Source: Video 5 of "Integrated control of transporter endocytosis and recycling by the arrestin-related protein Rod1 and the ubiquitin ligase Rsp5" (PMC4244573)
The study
The authors use live imaging of budding yeast (Saccharomyces cerevisiae) in a microfluidics chamber to study how nutrients control the trafficking of plasma membrane transporters. Adding glucose to lactate-grown cells triggers endocytosis of transporters such as Jen1. Rod1 is an arrestin-related adaptor protein that works with the ubiquitin ligase Rsp5 in this response.

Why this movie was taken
To follow where Rod1 is in the cell over time after glucose is added, next to a compartment marker. Otherwise wild-type cells express Rod1-GFP and Sec7-mCherry, a marker of the trans-Golgi network. They were grown for 4 h in lactate medium, then filmed for 45 min after glucose addition. Left panel: Rod1-GFP (green). Middle: Sec7-mCherry (red). Right: merge. Spinning-disk confocal, 100× objective, images denoised. The printed clock runs from 00:00 to 45:00 (min:s); 91 frames, so about 30 s apart. No scale bar is visible in the frames seen. Red and green may be acquired slightly apart in time, so fast-moving structures can appear shifted between channels.

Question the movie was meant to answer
Does the distribution of Rod1-GFP change over time after glucose addition, and how does it compare with that of Sec7-mCherry?

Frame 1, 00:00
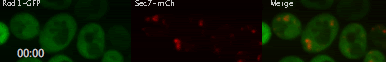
These yeast cells are still in their lactate-adapted state, with Rod1 spread through the cytosol and not gathered on any membrane. Rod1-GFP is diffuse and leaves out large rounded areas, most likely vacuoles. It shows no clear rim at the plasma membrane and no distinct puncta.

Sec7-mCherry marks the trans-Golgi network, where Sec7 activates Arf GTPases to drive vesicle formation. In budding yeast this network is not a single stack but scattered, maturing cisternae, hence the few separate spots per cell. In the merge these spots lie within the Rod1 haze, without matching Rod1 enrichment. The overlap therefore shows only that cytosol surrounds the Golgi, not that Rod1 is recruited there.

Cells on lactate import it through Jen1. When glucose arrives, Rod1 helps Rsp5 ubiquitylate Jen1, marking it for endocytosis and degradation in the vacuole. Earlier work indicates that the kinase Snf1 keeps Rod1 phosphorylated and inactive without glucose, and that glucose leads to its dephosphorylation and ubiquitylation; neither is visible here.

The experiment asks where Rod1 acts once switched on: at the plasma membrane, where endocytosis begins, at an internal sorting station such as the trans-Golgi network, or while remaining largely cytosolic.

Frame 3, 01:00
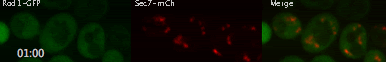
In the first minute after glucose, Rod1 has not visibly moved to any membrane. Rod1-GFP stays diffuse around the vacuoles, with no clear puncta or plasma-membrane rim and no enrichment where Sec7 spots lie. Its signal drops by about a quarter to a third in the first 30 s, in all neighbouring cells together, then holds steady, which is too fast and uniform to suggest Rod1 degradation; bleaching or a small focus change is more likely. Glucose signalling may already be altering Rod1's phosphorylation, but this reporter would not show that.

The trans-Golgi network, meanwhile, looks different in every frame. Sec7 spots shift, split or cluster, and appear around the cell periphery and vacuole edges; the rightmost of the three central cells goes from a few faint spots to several bright ones. In other yeast work, these compartments are highly mobile and carry Sec7 for only a few minutes as they mature (PMC6703704). Changes within 30 s therefore probably owe as much to cisternae moving through the focal plane as to maturation, and a glucose effect on the Golgi cannot be concluded yet.

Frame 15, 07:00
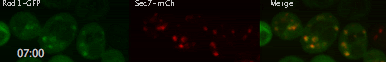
About 2 min after glucose, Rod1 begins to gather on the trans-Golgi network. At 02:00 the first weak Rod1-GFP puncta sit on the bright Sec7 spots of the left and middle cells; by 04:00 all three central cells have distinct ones, and recruitment builds to its strongest so far at 06:30-07:00, with most puncta on Sec7. The left cell's brightest spot at 06:30 holds more than three times the cytosolic Rod1 level. Bleed-through is unlikely, since equally bright Sec7 spots at 01:00 had almost no Rod1 counterpart. Much Rod1 stays cytosolic, and no plasma-membrane rim appears.

The puncta change from frame to frame, but so do the Sec7 spots. Rod1 may exchange with the cytosolic pool, or it may stay on cisternae that mature and move out of the focal plane; a single plane every 30 s cannot separate these. Some Sec7 spots carry little Rod1, perhaps because recruitment depends on cisternal age or cargo.

A delay of minutes suits existing Rod1 being switched on, probably by dephosphorylation and Rsp5-dependent ubiquitylation. Rod1 may then recognise internalised transporters such as Jen1 and sort them toward the vacuole, but no cargo is labelled here, and brief action at the plasma membrane could be missed.

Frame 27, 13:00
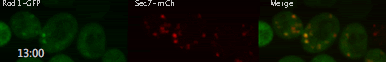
Rod1 is still on the trans-Golgi network, but its recruitment now swings from frame to frame and differs between cells. Through 11:30, Rod1-GFP puncta keep turning up on Sec7 spots in all three cells, with a large one at the edge of the middle cell at 11:30.

At 12:00 Rod1 is weak in the left and middle cells, although the left cell still has a bright Sec7 cluster, while the right cell keeps one clear punctum on Sec7. This low lasts one frame: by 12:30 strong puncta are back in the left and middle cells, and at 13:00 two Rod1-rich cisternae stand out at the edge of the middle cell. The right cell by then has only weak patches, but its Sec7 spots in view are also few and dim, so it is not evidence that Rod1 has left a persisting Golgi.

Rod1 and Sec7 patterns match well within a frame and both change by the next, so cisternae turning over and moving through the focal plane could produce much of this fluctuation. Less cargo or less active Rod1 could lower occupancy too, but no lasting decline is established. No plasma-membrane rim appears.

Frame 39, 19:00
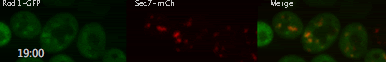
Rod1 is still being recruited to the trans-Golgi network 15-19 min after glucose, and now the right cell begins to fall behind the other two. Rod1-GFP puncta reappear on Sec7 spots in the right cell by 13:30-14:00, so its faint look at 13:00 was a passing low. The middle cell has an especially strong punctum at 14:30, and at 15:00 a patch beside its vacuole matches a bright, branched Sec7 structure, perhaps cisternae clustered together; by 16:00 both have changed shape and Rod1 there is weaker. At 16:30-17:00 Rod1 puncta are clear in all three cells.

At 18:00-19:00 the left and middle cells keep distinct Rod1 puncta on Sec7, including a bright cluster in the middle cell, with no general loss from their cisternae. The right cell's Sec7 spots, in contrast, carry only faint Rod1. The cytosolic signal has changed little, so bleaching is an unlikely cause. The right cell may have less transporter cargo or less active Rod1, though its earlier lows recovered. Rod1 still forms no plasma-membrane rim.

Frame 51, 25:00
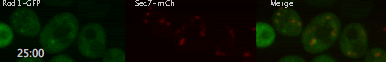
Rod1 is still being recruited strongly to the trans-Golgi network in the left and middle cells more than 20 min after glucose, while the right cell drops out. At 20:00 Rod1-GFP forms an extended patch along the middle cell's edge, matching an equally extended Sec7 cluster. Several puncta dot this cell at 22:00, nearly all on Sec7. The left cell's very bright Sec7 cluster at 21:00 carries a clear Rod1 patch, and those at 23:00-23:30 carry even more. By 24:00 the middle cell has faded to weak patches; at 25:00 one clear punctum remains there, on a Sec7 structure. The right cell has modest puncta at 19:30, then looks largely cytosolic.

Brighter Sec7 structures generally hold more Rod1, as expected if Rod1 is on this membrane, but the match is loose: the 21:00 cluster has more Sec7 than the 23:00 one and less Rod1. Occupancy probably also depends on cargo or cisternal stage.

Rod1 therefore wanes cell by cell rather than everywhere at once. The middle cell's Sec7 spots also dim somewhat at 24-25 min, so cisternal turnover or focus may contribute to its low.

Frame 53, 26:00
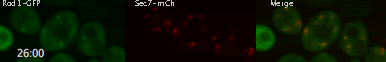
Rod1 remains on the trans-Golgi network, but in this minute it is modest and moves with the cisternae. The Rod1-GFP punctum that stood out in the middle cell at 25:00 is gone by 25:30, when Rod1 instead gathers on Sec7-bearing cisternae along the opposite edge of the vacuole. By 26:00 that patch has mostly dispersed, leaving weak enrichments on several Sec7 spots. The left cell keeps a weak punctum near its lower edge, and the right cell shows slight patches near Sec7 spots in an otherwise diffuse signal.

The middle cell's Sec7 spots are numerous again at 25:30-26:00, though only slightly brighter than at 24-25 min, so Golgi membrane is available while Rod1 on it is low. One minute is too short to call this a decline, because earlier lows of this kind recovered and cisternae keep passing through the focal plane. Less cargo reaching these cisternae, or less active Rod1, remains possible; neither is labelled. Rod1 still forms no plasma-membrane rim.

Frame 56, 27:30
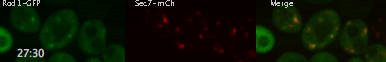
Rod1 recruitment to the trans-Golgi network picks up in the middle cell at 26-27 min. By 26:30, Rod1-GFP forms four or so distinct puncta around its vacuole, mostly on Sec7 cisternae. At 27:00 there is a comparable set, all on Sec7 but partly at other places, and by 27:30 the clearest are near the lower edge. The left cell gains a strong Rod1 punctum at 27:30 on a bright Sec7 cluster, whereas at 27:00 an equally bright Sec7 spot carried only about half as much Rod1. Sec7 amount alone therefore does not set Rod1 occupancy.

The right cell stays largely cytosolic even when a bright Sec7 structure appears at its edge, so cells probably differ in cargo load or Rod1 activity. The left cell's 27:30 punctum sits slightly to one side of its Sec7 peak. Rod1 might favour a particular stage of cisternal maturation or part of the cluster, but movement between the two exposures could produce the same offset. No plasma-membrane rim forms.

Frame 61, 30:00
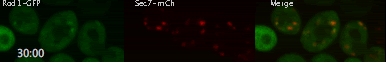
Rod1 keeps appearing on the trans-Golgi network almost 30 min after glucose, and the middle cell remains the most active. There, Rod1-GFP puncta are weak at 28:00 but sit on several Sec7 cisternae around the vacuole at 28:30 and 29:00. At 29:30 one clear punctum and several weaker ones remain on Sec7, and by 30:00 two mark Sec7 structures along one side of the vacuole. Because the Sec7 spots rearrange just as fast, these swings probably include cisternae maturing or leaving the focal plane, not only Rod1 binding and release.

The left cell's strong punctum is gone by 28:00 as its Sec7 cluster breaks up. Only weak patches return by 30:00, despite several bright Sec7 spots. The right cell stays nearly diffuse, even with bright Sec7 at 28:30.

Neighbouring cisternae carry different shares of Rod1: in the middle cell at 30:00, a Sec7 spot about half as bright holds more Rod1 than the brighter one beside it. Rod1 probably responds to cargo or cisternal stage as well as to the amount of this membrane. The cytosolic pool looks steady, and no plasma-membrane rim appears.

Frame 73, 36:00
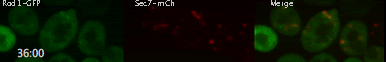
Rod1 is still being recruited to the trans-Golgi network past 30 min, but strong binding is now largely confined to the middle cell. There, Rod1-GFP forms a bright punctum on a large Sec7 structure at 32:00, then on a different cisterna at the opposite edge at 33:00. It returns to the first region at 34:00 and is brightest there at 35:00, on a Sec7 cluster. At 35:30 the brightest Sec7 spot, in that region, holds less Rod1 than a dimmer one across the vacuole, so occupancy again differs between cisternae. At 36:00 a weaker Rod1 streak still follows the elongated Sec7 structure.

The left cell has small puncta on Sec7 at 31:00-32:00, then only weak ones. The right cell stays almost diffuse despite bright cisternae at 34:30 and 36:00. These cells have probably cleared more cargo or have less active Rod1.

The middle cell also changes shape: its outline is pointed by about 31:00, and a small nipple projects beside the Sec7 cluster by 36:00, probably an emerging bud. Polarised secretion could concentrate late Golgi near a growth site, independently of Rod1.

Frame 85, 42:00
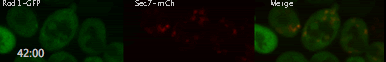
Rod1 is still being recruited strongly to the trans-Golgi network at 37-40 min, again mostly in the middle cell, but by 42:00 it is largely cytosolic. At 37:00 Rod1-GFP is concentrated on a compact, bright Sec7 structure beneath the pointed tip. At 38:00-38:30 this cell has several smaller puncta, and at 39:30 another strong one coincides with its brightest Sec7 structure beside the vacuole. Smaller puncta follow at 40:00-40:30, then only faint patches by 41:30-42:00.

The left cell shows one small punctum on Sec7 at 37:30 and another at its edge at 42:00, where the rest of its Sec7 cluster carries little Rod1. The right cell is almost diffuse, and its Sec7 signal has also become weaker, so part of its low may be fewer cisternae in view. In the other cells cisternae are still available but poorly occupied, probably because of less cargo or Rod1 activity.

The middle cell's tip lengthens into a small protrusion, with Sec7 repeatedly clustered at its base, which strengthens the bud reading. The vacuole looks more lobed from 39:00, which remodelling or a focal shift could explain. No plasma-membrane rim forms.

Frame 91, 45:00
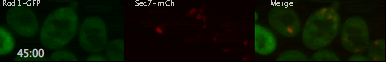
By 45 min, Rod1 is back to being almost wholly cytosolic, after a last weak round of recruitment to the trans-Golgi network. Only the middle cell takes part clearly: small Rod1-GFP puncta sit on Sec7 cisternae near its growing tip at 42:30 and 43:00, with another at the opposite edge at 43:00. From 43:30 they fade to faint patches, one still on Sec7 at 44:00, and by 44:30 little remains. The final frame is blurred, so its smooth look adds only limited weight.

Sec7 cisternae remain in all three cells, although fewer and dimmer in the right one, and the left cell's compact, bright Sec7 structure at 45:00 has only a faint Rod1 counterpart. The Golgi thus outlasts most of Rod1's binding.

The middle cell's tip has grown into a small knob with a narrowed base, about a sixth of the cell's length, most likely a young bud. Sec7 stays gathered near its base, so growth continues there as Rod1 leaves.

Overall, glucose triggers Rod1 recruitment to this network after about 2 min, and it wanes at different times in different cells. Probably Rod1 sorts internalised transporters there until cargo or Rod1 activity falls; neither was labelled. No plasma-membrane rim ever appeared, though brief action there remains possible.

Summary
Yeast growing on lactate import it through Jen1. When glucose arrives, Rod1 and Rsp5 mark such transporters for removal. At 00:00 Rod1-GFP is spread through the cytosol, excluded from the vacuoles, while Sec7 marks scattered trans-Golgi cisternae. About 2 min after glucose, Rod1 begins to gather on these cisternae, and recruitment is strong in all three central cells by 06:30-07:00, mostly on Sec7. Much Rod1 stays cytosolic. Puncta change every 30 s, but so do the Sec7 spots, so binding and release cannot be told from cisternae maturing or leaving the focal plane.

Recruitment then wanes cell by cell. The right cell weakens from about 18 min and is mostly diffuse after 20 min. The left cell has strong puncta until 27:30 and smaller ones at 31:00-32:00. The middle cell keeps strong puncta until 39:30 and weak ones until about 44:00. By 45:00 Rod1 is almost wholly cytosolic although Sec7 cisternae remain. Falling cargo or Rod1 activity probably explains the decline.

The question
Yes: after glucose, Rod1-GFP changes from diffuse to partly punctate, and most puncta coincide with Sec7-mCherry. The movie answers clearly that Rod1 is recruited to the trans-Golgi network for part of the response: compare 00:00-01:00 (diffuse) with 07:00, 20:00 and 35:00 (puncta on Sec7) and 44:30 (mostly diffuse). Equally bright Sec7 spots gain Rod1 and later, in the left and right cells, lose most of it, so Rod1 occupancy changes. The cytosolic signal is steady after the first 30 s, so bleaching does not explain this. Duration is answered only partly, because three cells are seen in one plane and the right cell's Sec7 also weakens. Another movie of this study supports glucose dependence: Rod1-GFP puncta vanish within 1-2 min of returning to lactate. Rod1's function here is not shown, since no cargo is labelled. In the study's Jen1-GFP movie, Jen1 has largely left the cell surface by about 15 min, so Rod1 on the Golgi at 20-40 min may handle later sorting, not just the first internalisation. Rod1 forms no visible plasma-membrane rim, but brief or sparse action there could be missed.

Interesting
1. Rod1 occupancy varies among cisternae. Brighter Sec7 structures generally hold more Rod1, but in the left cell equally bright ones hold about twice as much at 27:30 as at 27:00. Rod1 may recognise cargo or maturation stage. The difference is fairly certain, its cause is not. Fast volumetric imaging that follows single cisternae with early and late Golgi markers, plus tagged Jen1, would test this.

2. Cells wind down at different times: at matched Sec7 brightness, Rod1 falls in the left and right cells while the middle cell holds steady until about 42 min. They may differ in transporter load or glucose signalling. Confidence is moderate with three cells. Imaging many cells, relating Jen1 level to Rod1 duration, or removing transporters, would test it.

3. The middle cell's outline becomes pointed by about 31 min and grows into a small knob by 45:00, most likely a bud, with Sec7 clustered at its base. Polarised growth may gather the Golgi there and help explain this cell's prolonged response. The bud is likely; the link is tentative, and Rod1 fades while the bud still grows. A bud-neck or polarity marker, and comparison of budding with unbudded cells, would test it.

